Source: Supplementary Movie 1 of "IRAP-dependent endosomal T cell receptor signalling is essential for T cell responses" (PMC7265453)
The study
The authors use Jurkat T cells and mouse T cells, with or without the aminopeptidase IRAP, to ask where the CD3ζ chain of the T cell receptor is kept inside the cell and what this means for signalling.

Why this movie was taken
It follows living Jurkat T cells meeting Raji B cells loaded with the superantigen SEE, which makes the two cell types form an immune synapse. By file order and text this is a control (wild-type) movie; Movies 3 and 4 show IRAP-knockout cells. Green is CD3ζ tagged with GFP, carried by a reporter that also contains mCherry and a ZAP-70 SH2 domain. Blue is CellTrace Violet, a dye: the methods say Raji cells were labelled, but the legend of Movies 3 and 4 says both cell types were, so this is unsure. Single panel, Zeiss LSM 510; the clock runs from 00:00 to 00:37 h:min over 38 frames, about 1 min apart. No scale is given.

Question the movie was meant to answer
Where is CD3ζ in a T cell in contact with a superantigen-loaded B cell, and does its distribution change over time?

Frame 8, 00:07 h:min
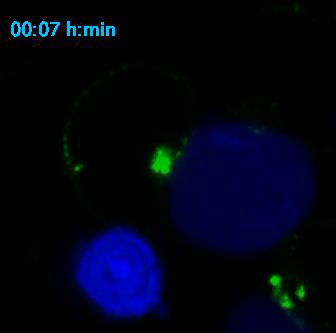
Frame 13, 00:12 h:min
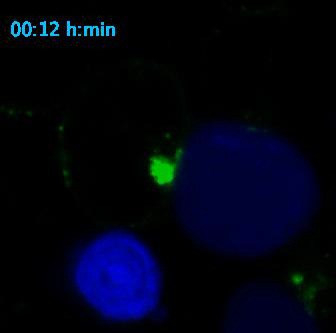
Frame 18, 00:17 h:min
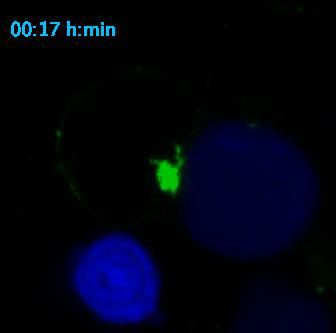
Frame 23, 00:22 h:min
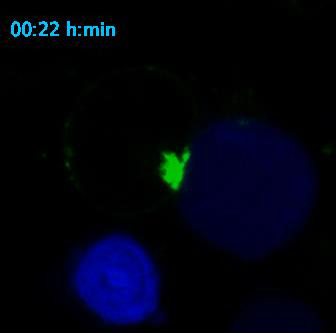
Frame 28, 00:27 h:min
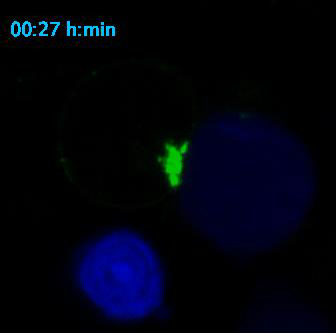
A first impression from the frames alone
CD3ζ keeps reappearing at one small site on the contact while the store shifts beside it. Frames: the puncta at 00:05-00:08, the streak from 00:11, the beaded arm at 00:17, the prong and rod at 00:22-00:28, the spine tip at 00:30-00:35 and the strand tip at 00:37 all end at nearly the same stretch of the T cell's edge. Meanwhile the store slides back and forth along the contact and changes shape. The notes treat these as separate arms. Inference: they may be successive views of one persistent site, such as a TCR patch held by SEE-MHC, an anchored microtubule end or a fixed docking site, which the store repeatedly reconnects to. At 00:00 the arm lay on the opposite side of the store, so the site may have been set up in the first minutes. Much of the contact beyond this site stays nearly empty of CD3ζ.

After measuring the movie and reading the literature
Receptor signal keeps sides, not one spot
In one T cell touching a B cell, receptor signal always lies on the same side of the internal receptor store, but its outermost spot first moves along the contact toward the store and an arm of the store later lengthens the other way, so it does not mark one fixed spot.

The claim that needs testing is that one small place on the contact keeps its CD3ζ while the store shifts beside it. The decisive tests, a surface label, a microtubule label and fast z-stacks, cannot be run on this file. What can be tested, position along the contact, came out mostly against it, in one cell.

Part of the observation holds. In 33 of 33 frames from 00:05, CD3ζ lies on the same side of the store at the Raji edge. It is not glare: the opposite side of the store, at equal distance, is much darker.

The site is not fixed. Between 00:06 and 00:17 the outermost spot lies steadily closer to the store, from 224° to 203° around the Raji cell, about 25 px or one sixth of a T cell diameter, in almost perfect order even when frames are scored independently (rho -0.99). From 00:18 an arm of the store lengthens along the same edge and its tip moves back outward (rho about +0.9). Over the whole period the tip wanders as much as the store (SD 3.8° and 3.1°).

Several measurements limit this reading. The store drifts in the same directions in both periods. Judged from the T cell's rim, the approach falls mainly in the first six frames and is weaker. Brighter tip measures do not show the approach, and local peaks do not show the outward movement. With one plane per minute, the same spot cannot be shown to persist.

The final minutes looked like the best case for an attached end: the store slides away and the tip stays, drawing out a strand. That is true only relative to the Raji cell. Relative to the T cell the store stays and the tip moves outward. A patch held on the Raji side, or a growing arm while the T cell shifts, fit equally.

In the second wild-type movie the main patch drifts, but a fainter spot and some patches stay put for 5 to 9 minutes, and no ordered approach was seen on its two contacts. Fixed patches may therefore exist in this system; this site is not shown to be one. Knockout movies show broad plaques without a similar store.

The source paper describes a dynamic synapse supplied from the store; none of the figures viewed tracks positions. Lateral movement of receptor followed by delivery from the store is published in killer T cells, and two-way traffic around a central store in Jurkat cells. The ordinary account, clusters or vesicles approaching the store followed by the store spreading along the contact, is the likeliest, but its cause is untested here.

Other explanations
1. One persistent site on the T cell's contact (first reader), about 10%. For: signal in the sector in 33 of 33 frames; tip and store nearly uncorrelated. Against: ordered 21° approach and later reversal; tip wanders as much as the store; in the T cell's own frame the tip moves 14 px in frames 33-38.
2. A patch held on the Raji surface while cells move or roll, about 15%. For: in frames 33-38 the tip holds relative to the Raji cell while the T cell shifts; stationary patches in Movie 2; tip and Raji dye texture correlate (r about 0.7). Against: removing the rotation does not tighten the tip (SD 3.4 to 4.2°); over frames 7-18 texture turned about -4° while the peak moved -21°; late texture match is weak (0.5-0.7).
3. Unrelated tubules or vesicles crossing the section, about 20%. For: one plane, 1 min steps, other spots above the store in frames 12-16. Against: order of the peaks (rho -0.99).
4. Blur of the bright store: rejected by the other-side control.
5. Stage drift: rejected as sole cause by registration.

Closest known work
Nearest: PMC4448150 (opened, passages): TCR reaches the synapse centre in two waves, lateral movement in the membrane, then vesicle delivery as the centrosome docks. Same order as the reading here; differs in cell (mouse killer T cells), 4D imaging and time scale (1 and 6 min). Left as new here: only the slower, one-sided course in one Jurkat cell, which is a description, not a principle.
PMC5913236 (opened, passages): TCRζ vesicles move to and from a central endosome structure at the centrosome in Jurkat cells on coated glass.
PMC6255827 (opened, passages): live Jurkat-Raji pairs, CD3ζ-mCherry delivered from a store around the centrosome; no site analysis in the passages read.
PMC5964120 (opened, passages): LAT vesicles move between microclusters and dwell there; asks whether microclusters are targeting patches. Closest to the docking-site idea; LAT, not CD3ζ.
PMC6616304 (opened, passages): review of polarised recycling and fusion at the synapse.
PMC12936205 (abstract opening only): microclusters move inward, some outward.
PMC7265453 (source, opened): constant supply from the store.

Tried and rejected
T cell ellipse fit as reference: noisy, replaced by the rim top, which is only a one-axis reference. Automatic upper contact end: jumps to 256-257°, unused. Raji rotation correction: did not tighten the tip. Arm length against store top (r -0.5 to -0.7): not evidence of anchoring, partly built in by subtraction. Late arm brightness: display plateau. Green spot at the Raji top as rotation mark: moves differently from the dye texture. Frames 33-38 as proof of an attached end, as I first wrote: withdrawn, because in the T cell's frame the tip moves and the store does not.

